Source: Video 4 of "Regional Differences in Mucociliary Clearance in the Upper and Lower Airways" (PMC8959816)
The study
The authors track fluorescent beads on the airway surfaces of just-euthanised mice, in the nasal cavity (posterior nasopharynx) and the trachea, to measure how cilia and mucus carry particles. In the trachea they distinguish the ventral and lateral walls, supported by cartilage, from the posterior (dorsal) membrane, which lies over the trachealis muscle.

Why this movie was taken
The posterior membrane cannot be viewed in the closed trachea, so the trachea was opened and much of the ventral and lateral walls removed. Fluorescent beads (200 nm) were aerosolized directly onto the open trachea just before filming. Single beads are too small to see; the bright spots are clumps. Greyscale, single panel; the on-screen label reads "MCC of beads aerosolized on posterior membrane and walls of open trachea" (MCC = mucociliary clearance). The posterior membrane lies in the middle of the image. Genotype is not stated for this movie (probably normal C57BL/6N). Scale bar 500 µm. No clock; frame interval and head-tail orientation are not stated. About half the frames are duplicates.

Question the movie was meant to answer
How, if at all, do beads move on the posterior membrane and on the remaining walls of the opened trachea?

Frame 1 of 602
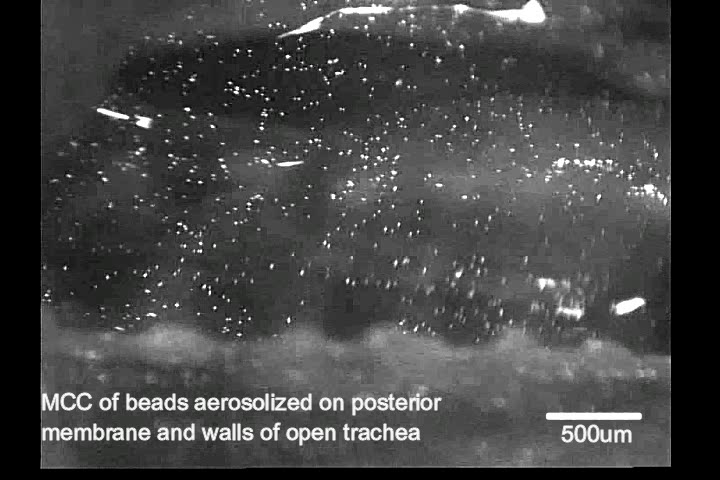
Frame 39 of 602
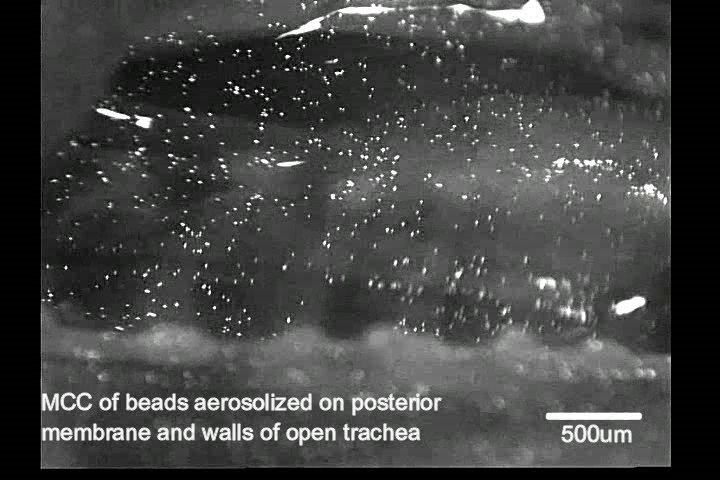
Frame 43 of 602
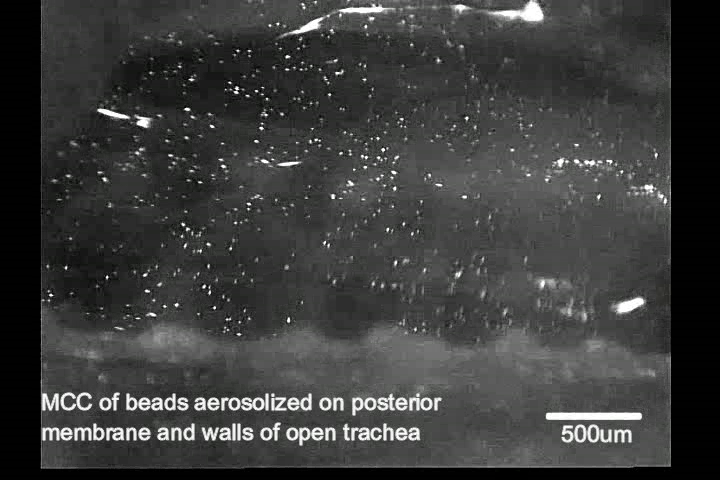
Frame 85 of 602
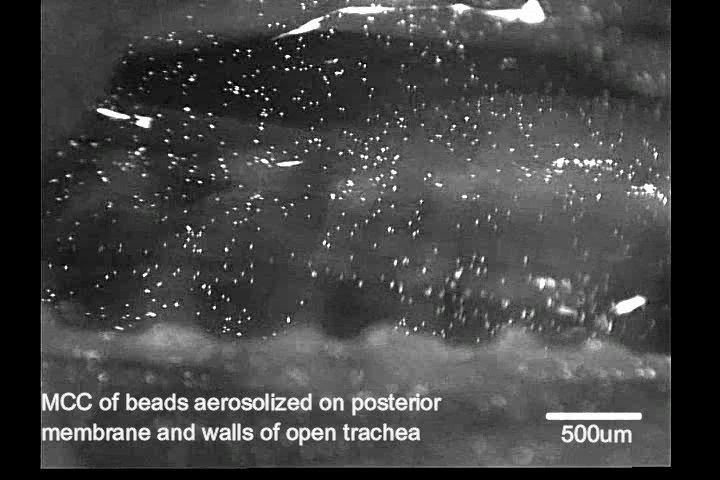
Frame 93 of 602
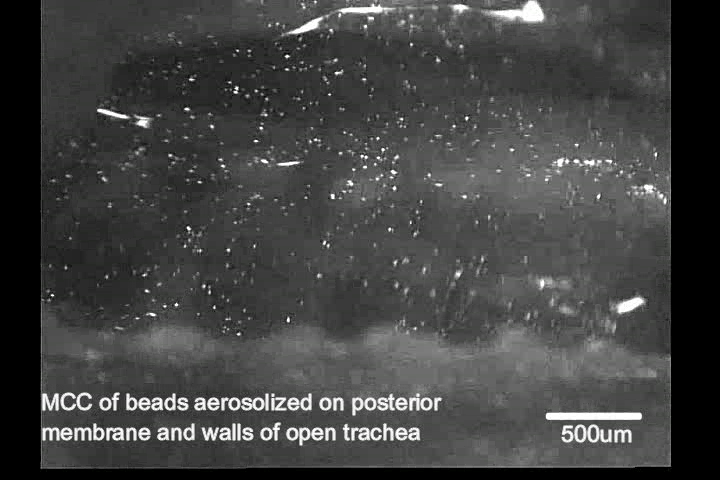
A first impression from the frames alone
Transport is confined to a narrow lane with a sharp boundary, and still clumps beside it are not drawn in. Seen: clumps move in one direction in a strip some 50-100 µm wide throughout the movie, while more than 400 clumps on either side usually stay within about 5-6 µm, although the aerosol covered the whole surface. Neighbours of the stream remain in place and no depleted zone spreads outward. Established: airway cilia normally propel surface liquid and mucus over broad ciliated areas. Inference: motion falls from several µm per frame to almost none over tens of µm, which suggests a biological or surface boundary (dense cilia or free liquid against trapping mucus or a poorly ciliated area), because general drying or death would affect both surfaces. Drainage in a groove is not excluded.

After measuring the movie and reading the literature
Beads move in thin lanes; neighbours stay put
On one opened mouse windpipe, bead clumps travel along a thin main lane and a few slower side tracks, while over nine in ten of the clumps beside it stay still and none was seen to enter it; the authors already describe the lane and the still walls.

Bead clumps on this opened mouse trachea travel along a thin thread, and most others stay where they landed. What was claimed beyond that needs narrowing: the thread is not the only thing moving. With each clump counted once, 16 of 17 followed clumps on the lane move and 23 of 398 off it do too, 20 of them in the same direction; the lane holds 41% of the moving clumps. They include a second, shorter lane 100-125 µm above the main one, and slow tracks up to 450 µm away.

The rest of the observation holds. The lane is 25-93 µm wide. Its edge is sharp: 0 of 14 followed clumps 50-93 µm from its axis move, early or late. Still clumps are not drawn in: 0 of 119 that began 50-370 µm away reached the lane, against 14 of 14 lane clumps that the same tracker kept in it. The test covers frames 1-235; later refocusing spoils long tracks, and by the end only 60-83% of clumps on the lower side are re-found. The second lane runs beside the first without joining it; my first version misread that as a drift inward. The lane seems to slow and thin, but single clumps do not show the slowing.

Lanes appear in three of four other tracheal movies, not in the Bpifb1 knockout, and the rabbit wall moves rather than lying still. No counts were made there, so the numbers belong to one preparation.

The source paper says this already: its legend calls the lane the posterior membrane and notes very little transport on the walls, and Fig 1B plots the rates. The nearest other paper I opened, from the same laboratory, shows streams beside immotile plaques. Left over are the measured profile and the entry count, which bears on the authors' remark that beads travel from wall to membrane, for this lane only.

The cause is untested. Valleys over the trachealis muscle fit best, about 50%: clefts exist in sections, and two parallel lanes with a still strip between would suit them. Against, the ventral wall carries a narrow stream too, so a mucus strand without a groove is a real rival. Dense cilia in the lane is weakened by equal ciliation of wall and membrane, which cannot exclude a 50 µm strip. Drainage needs a tilt test that the movie does not contain.

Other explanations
(1) A cohesive mucus strand or raft moving over a still layer, no groove: about 20%. For: streams beside still plaques on the ventral wall; still cohesive tracheal blanket. Against: wall and membrane have the same sialic acid mass, though that cannot resolve a strand.
(2) Dense cilia in the lane, sparse beside it (first reader): about 10%. Against: 41.9% ciliated on wall, 37.0% on membrane. For: ciliation is patchy (Fig 7B), the count could miss a 50 µm strip, and the authors offer sparse cilia for stuck wall beads.
(3) Gravity or drainage along a liquid thread: about 7%. Against: off-lane movers 450 µm away run the same way, which a tilt could also give; so it is not excluded. Tilt unknown.
(4) Drying or injury of opened walls as the main cause: about 13%. For: open-wall rate is below intact (1.6 against 3.3 mm/min). Against: humidified; some side clumps still move.
(5) Tracking or registration artefact: rejected; 16 of 17 on-lane against 23 of 398 off-lane in the same frames.

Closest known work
PMC8959816 (source; opened, read except the closing summary): states lane and still walls for this movie. Left as new: the measured profile, the still strip beside the lane, 0 of 119 entry.
PMC6170422 (opened, passages): nearest other paper, same laboratory; streams and rafts beside immotile plaques in intact mouse trachea. Differs: inhaled beads seen through the ventral wall; no posterior-membrane passage found.
PMC8008965 (opened, keyword passages only): nNOS and flow in mouse trachea; nothing found on lanes.
Not opened, abstract openings only: PMC5799192 (cilia organisation and mucus swirls); PMC5596833 (gland mucus bundles in piglet).

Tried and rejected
Skimage registration failed on a version argument, replaced in a check. Large saturated objects were excluded as peak-jumping. My first reading that side-lane clumps drift towards the main lane was rejected: the lane axis curves and their distance stays constant. Fragmented tracks were replaced by one entry per clump. In the early block 68 of 483 clumps were lost before 25 frames, including 9 of 26 on-lane clumps, so fast clumps are under-followed and the lane's share of movers is a minimum. Slowing of the lane rests on the kymograph only. No frame interval is stated; if playback is real time at 30 per second, 4.6 µm per kept frame would be about 4.2 mm/min, a guess.

